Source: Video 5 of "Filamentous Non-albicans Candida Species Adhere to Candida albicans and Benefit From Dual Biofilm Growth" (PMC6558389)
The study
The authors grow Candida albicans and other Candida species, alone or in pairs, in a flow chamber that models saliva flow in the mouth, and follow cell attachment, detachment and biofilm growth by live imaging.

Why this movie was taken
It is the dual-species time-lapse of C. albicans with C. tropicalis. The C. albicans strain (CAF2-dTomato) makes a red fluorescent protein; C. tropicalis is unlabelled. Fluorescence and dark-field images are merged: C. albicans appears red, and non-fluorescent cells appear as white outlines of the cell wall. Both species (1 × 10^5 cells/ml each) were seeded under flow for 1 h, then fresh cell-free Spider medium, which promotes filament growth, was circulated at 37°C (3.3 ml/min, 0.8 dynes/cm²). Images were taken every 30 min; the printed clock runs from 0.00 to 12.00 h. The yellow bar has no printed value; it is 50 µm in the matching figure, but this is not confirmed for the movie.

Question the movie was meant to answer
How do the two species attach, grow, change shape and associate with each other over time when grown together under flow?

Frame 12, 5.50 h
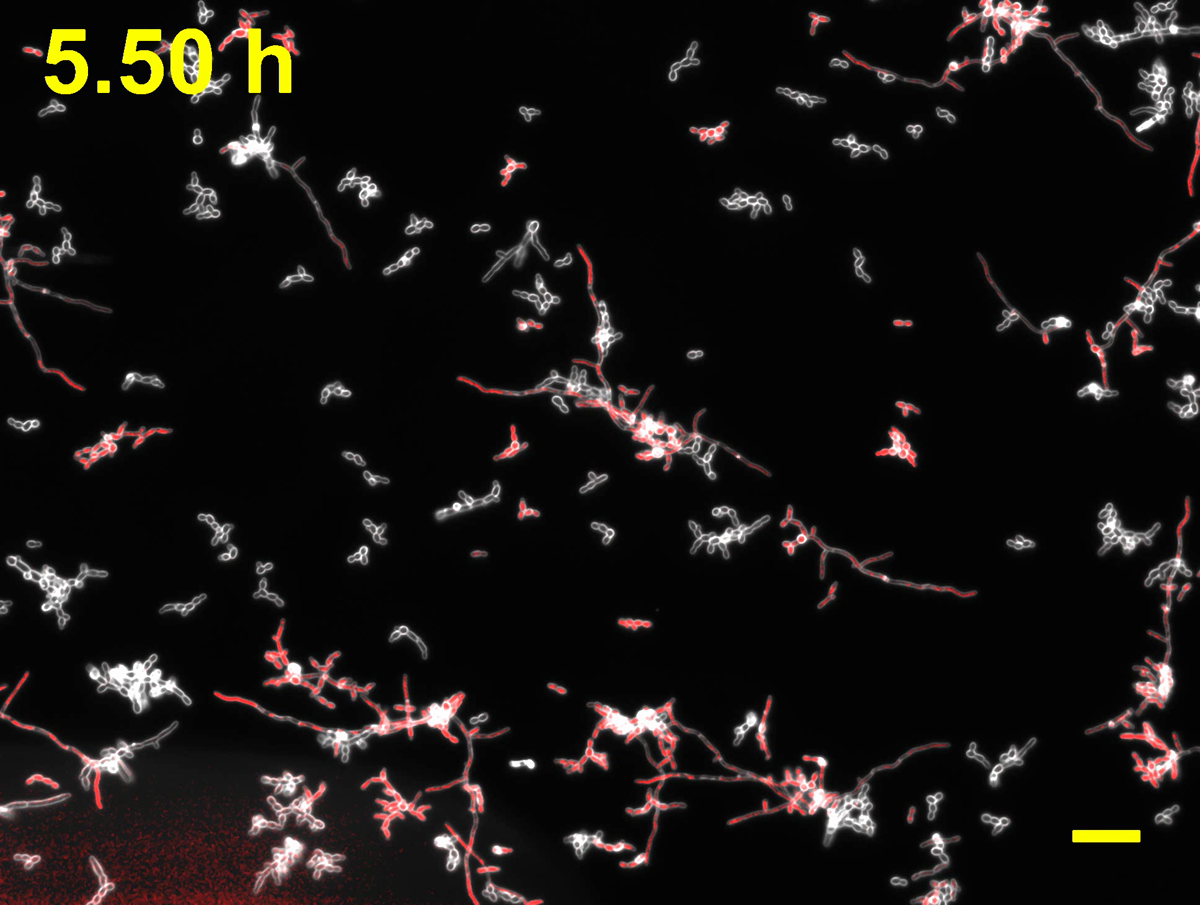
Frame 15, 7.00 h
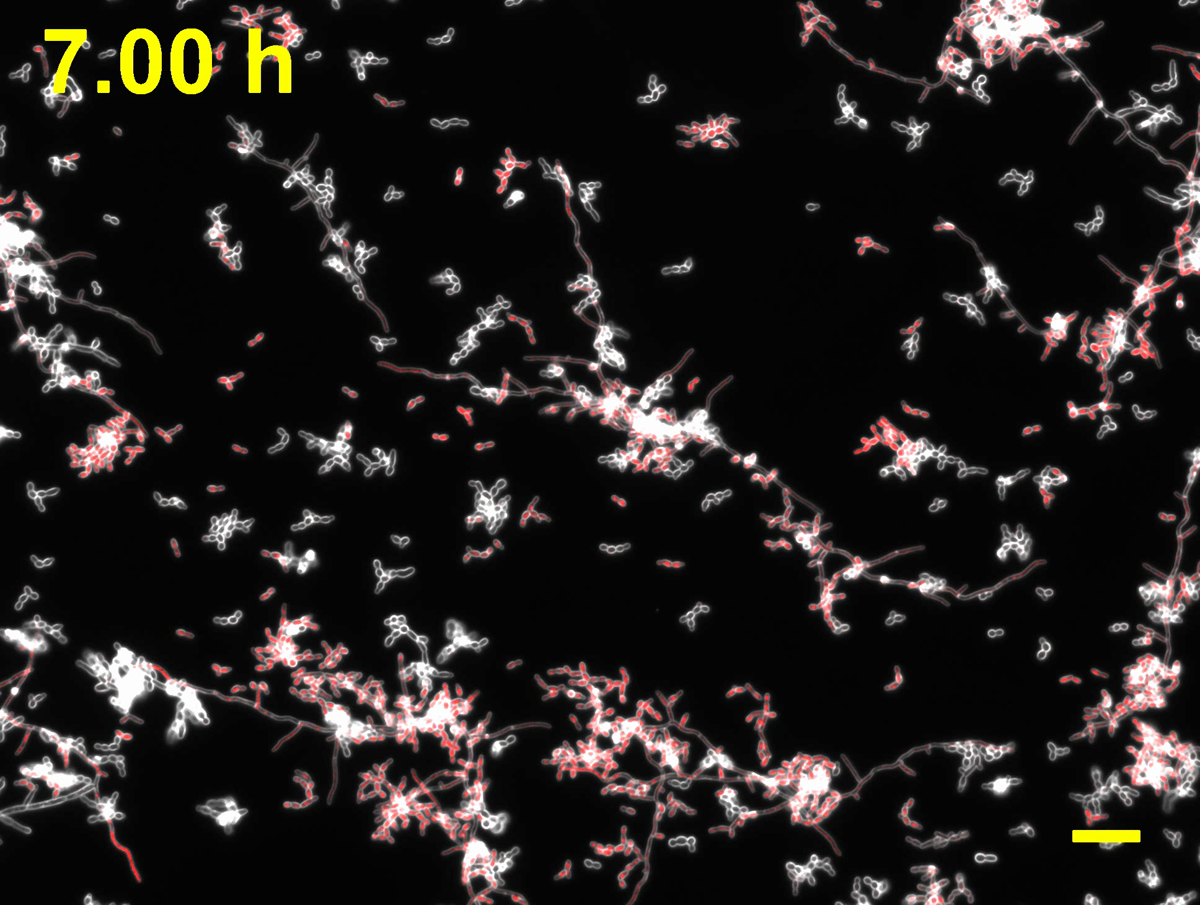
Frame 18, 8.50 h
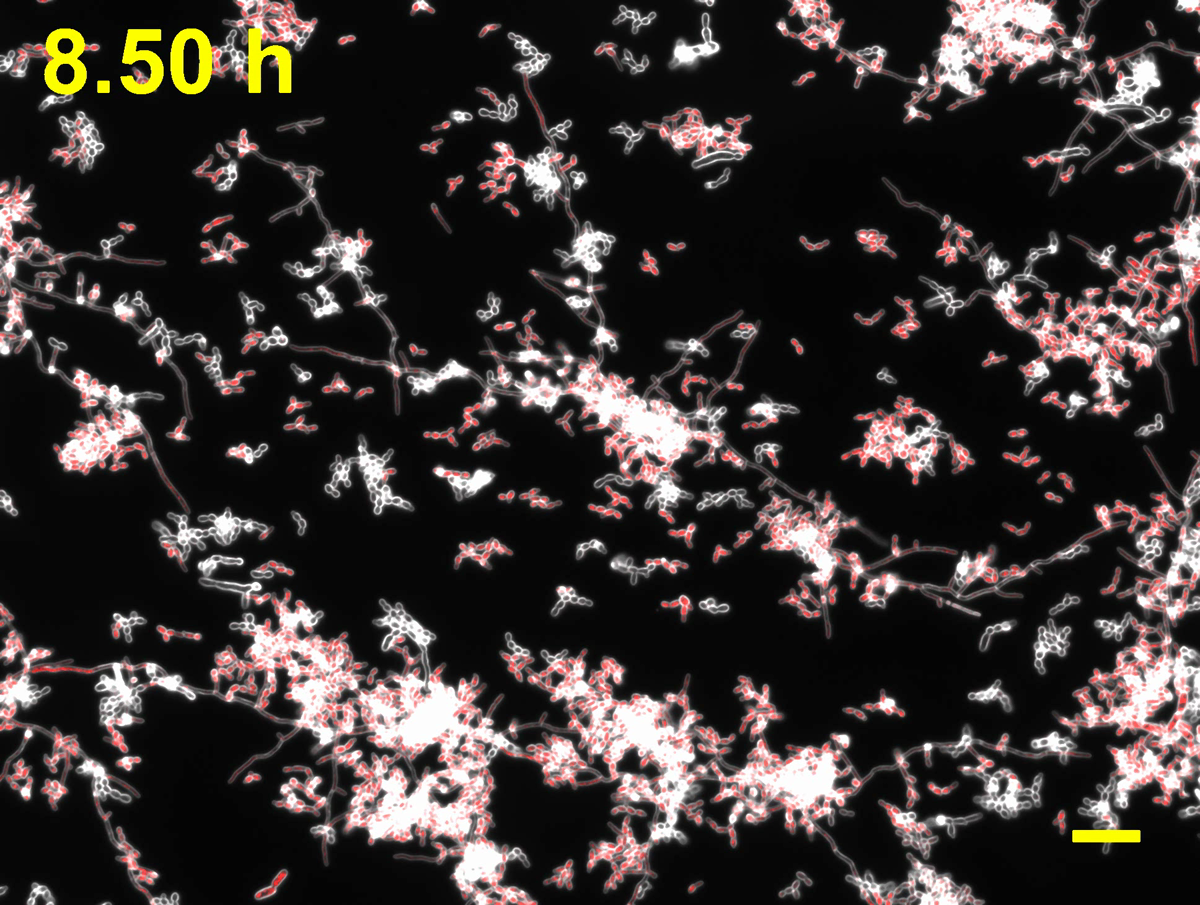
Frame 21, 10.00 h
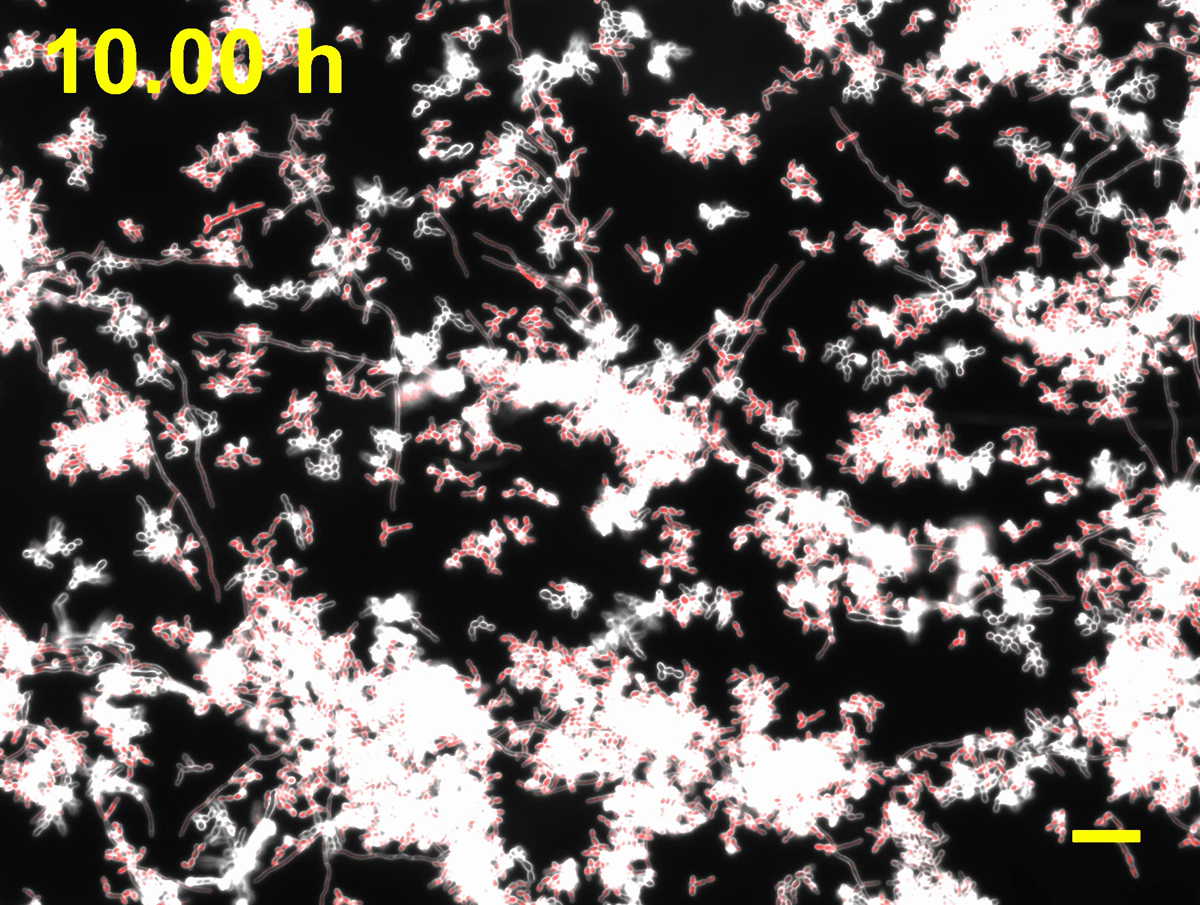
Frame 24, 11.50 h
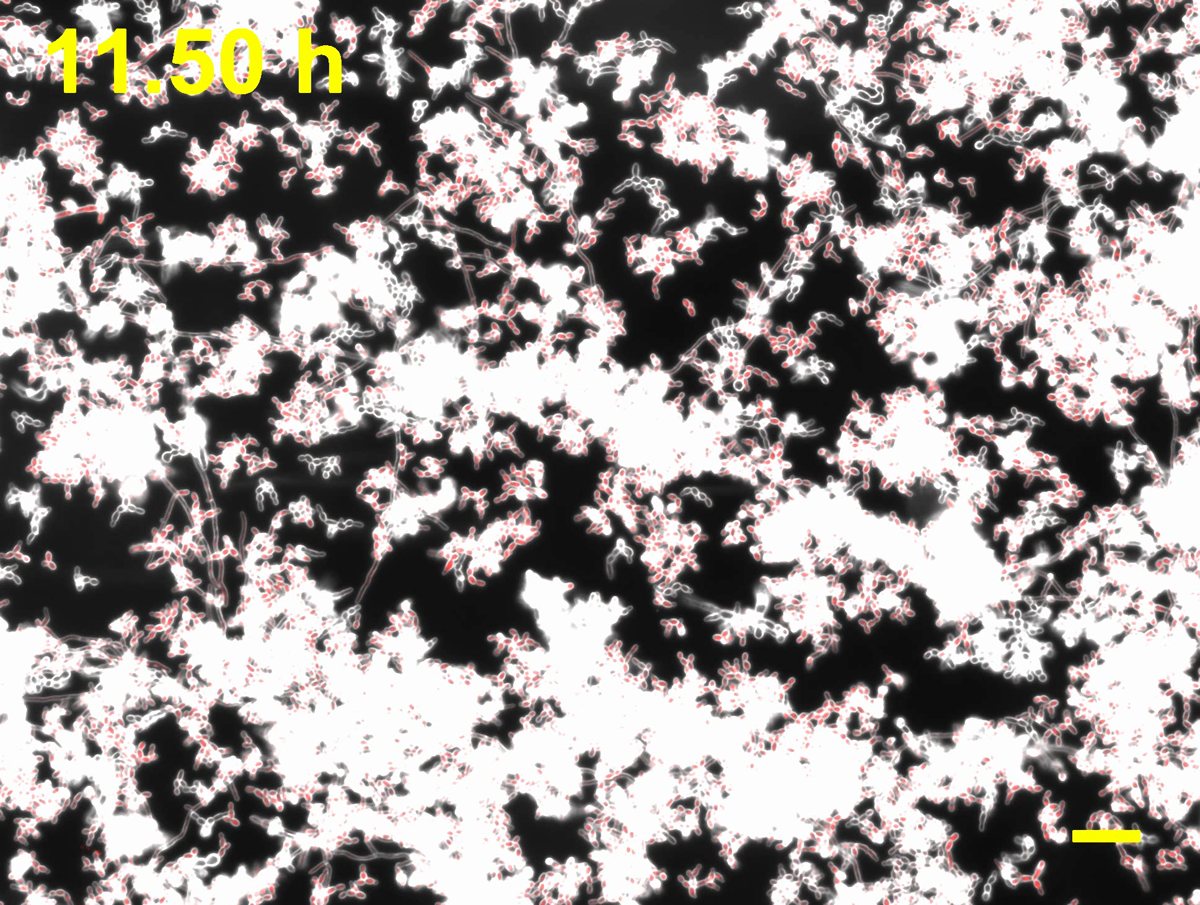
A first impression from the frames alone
Short, non-hyphal C. albicans groups survive exchange episodes that displace neighbouring C. tropicalis. Seen: several small dTomato-positive groups that settled by about 5.5-6.5 h hold the same places through the 6.5-7.0 h exchange, and later ones mostly hold through 8.5-9.0 and 10.0-10.5 h. Many unlabelled groups of similar size a few cell lengths away are replaced. These C. albicans groups have no long hyphae, so hyphal anchorage in the simple sense cannot explain the species difference. By contrast, a single round dTomato-positive yeast present at 0.5-1.5 h on the same open surface is gone by 2.0 h. Inference: late short cells may carry more adhesin than early yeasts, for example wall proteins inherited from or induced in hyphae, or the surface may have become conditioned by matrix. This would separate cell shape from adhesive state.

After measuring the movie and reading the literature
Short C. albicans cells hold better than C. tropicalis
In one mixed film under flow, small C. albicans clumps without long filaments stayed in place more often than similar-sized C. tropicalis clumps when cells were lost (63 of 93 against 18 of 58), but late C. albicans cells did not measurably hold better than early ones.

Two Candida species share a surface under steady flow. The reader saw small C. albicans groups without long hyphae stay while nearby C. tropicalis groups were replaced, and inferred that late short cells may be stickier than early yeasts.

The inference is not supported. One early round red yeast does vanish, but 44 of 48 early red groups were kept from one frame to the next. During loss episodes compact early red groups held 6 of 10 times and late ones 55 of 81 (p=0.72). Ten early groups cannot exclude a moderate change. Early compact groups also show no significant species gap (7 of 11 against 19 of 43). No adhesin was measured, so mechanism is untested.

The species difference seen late is real in this film. The camera is stable. Losses come in bursts: in some intervals most cells of both species stay, in others most C. tropicalis goes. In late bursts, 63 of 93 compact red groups held and 18 of 58 unlabelled ones; away from large clusters, 45 of 61 against 12 of 43. Without choosing bursts it was 90 of 106 against 35 of 68. Red led in all five bursts, though only one is significant alone. Size, length and interval do not remove the effect. Freshly landed groups show it too, 26 of 45 against 9 of 34. It is a tendency: 37 of 127 red groups were lost in late bursts. In the exact patch named, numbers are too small to test, and 10.0-10.5 h could only be viewed.

Other movies agree indirectly. C. albicans alone keeps nearly all small groups; C. tropicalis alone keeps mostly a quarter to a half until about 9 h. With C. dubliniensis both hold.

The source paper already plots higher detachment of C. tropicalis in mono-culture, describes budding clumps that come away, and names detachment as the main determinant of these films. It does not report retention by species, or of short C. albicans groups, in the mixed film. Elsewhere, dispersed biofilm yeasts are known to adhere better, some carrying a hyphal wall protein, and the yeast protein Ywp1 supports attachment under flow.

What is left is modest: in one field, the known species difference extends to compact, non-hyphal groups side by side. Height, faint contacts and the cause of the bursts are unmeasured. Replicate films with a labelled C. tropicalis and images every two minutes would test it.

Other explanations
1. Late short C. albicans cells became stickier than early yeasts (reader's inference), about 12%. For: biofilm-dispersed yeasts adhere better than planktonic ones and about 33% express HWP1; early compact groups lack a significant species gap (7/11 vs 19/43). Against: early 6/10 vs late 55/81, p=0.72. Early red groups are too few to settle it, and no adhesin was stained.
2. Drag or height: large groups are lost more (log-area coefficient -0.8 to -1.2). Likely contributes, about 10% as the whole cause; the gap remains after size adjustment and within brightness bins (20/28 vs 16/47; 33/46 vs 2/9). Height was not measured.
3. Age selection, about 5%: newcomers also differ.
4. Hidden contact with hyphae, about 5%: the gap remains >25 px from large clusters (26/34 vs 10/28), and a lower threshold found no faint link for the red groups. Very dim or out-of-focus links are not excluded.
5. Surface conditioning: C. tropicalis alone holds better after about 9 h, so possible as an addition, but it would not separate species on one surface.
6. Chance overlap or drift: measured and too small.

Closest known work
PMC6558389 (source, opened): nearest. Same: C. tropicalis detaches more than C. albicans under this flow. Differs: biomass in mono-culture, not short groups side by side.
PMC6707306 (opened): C. albicans in the same flow system; late growth has stronger adhesion maintenance, helped by the yeast wall protein Ywp1, and als1/als3 loss has only a small late effect. Differs: bulk biomass, no C. tropicalis.
PMC2847914 (opened): yeasts dispersed from C. albicans biofilms adhere more to plastic than planktonic yeasts. Close to the reader's inference; differs in being a static well test of 24 h cells.
PMC6106089 (opened): about 33% of dispersed yeasts express HWP1 and about 64% YWP1, so separation of shape from wall-protein state is already known.
PMC9433541 (opened, selected passages): C. albicans and C. tropicalis biofilm at 24-96 h; no flow retention in those passages.
PMC7595616 and PMC5715965 (abstract openings only): germinated cells adhere more strongly than yeasts; flow method.
Left as new: the group-by-group retention count for compact, non-hyphal cells of both species in one film.

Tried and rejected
Late cells hold better than early: not found (6/10 vs 55/81, p=0.72), but underpowered. Early compact species gap: not significant (7/11 vs 19/43). Drift, repeated frames and chance overlap: too small. Age alone: newcomers differ too. Size alone: adjusted effect remains. Contact with networks: effect remains at >15 and >25 px. Failed scripts: a check returned nothing, a check had a syntax error; neither is used. After 9.5 h groups merge and were not scored. Tests that could not be run: adhesin staining or mutants, labelled C. tropicalis, height, replicate films, faster imaging.

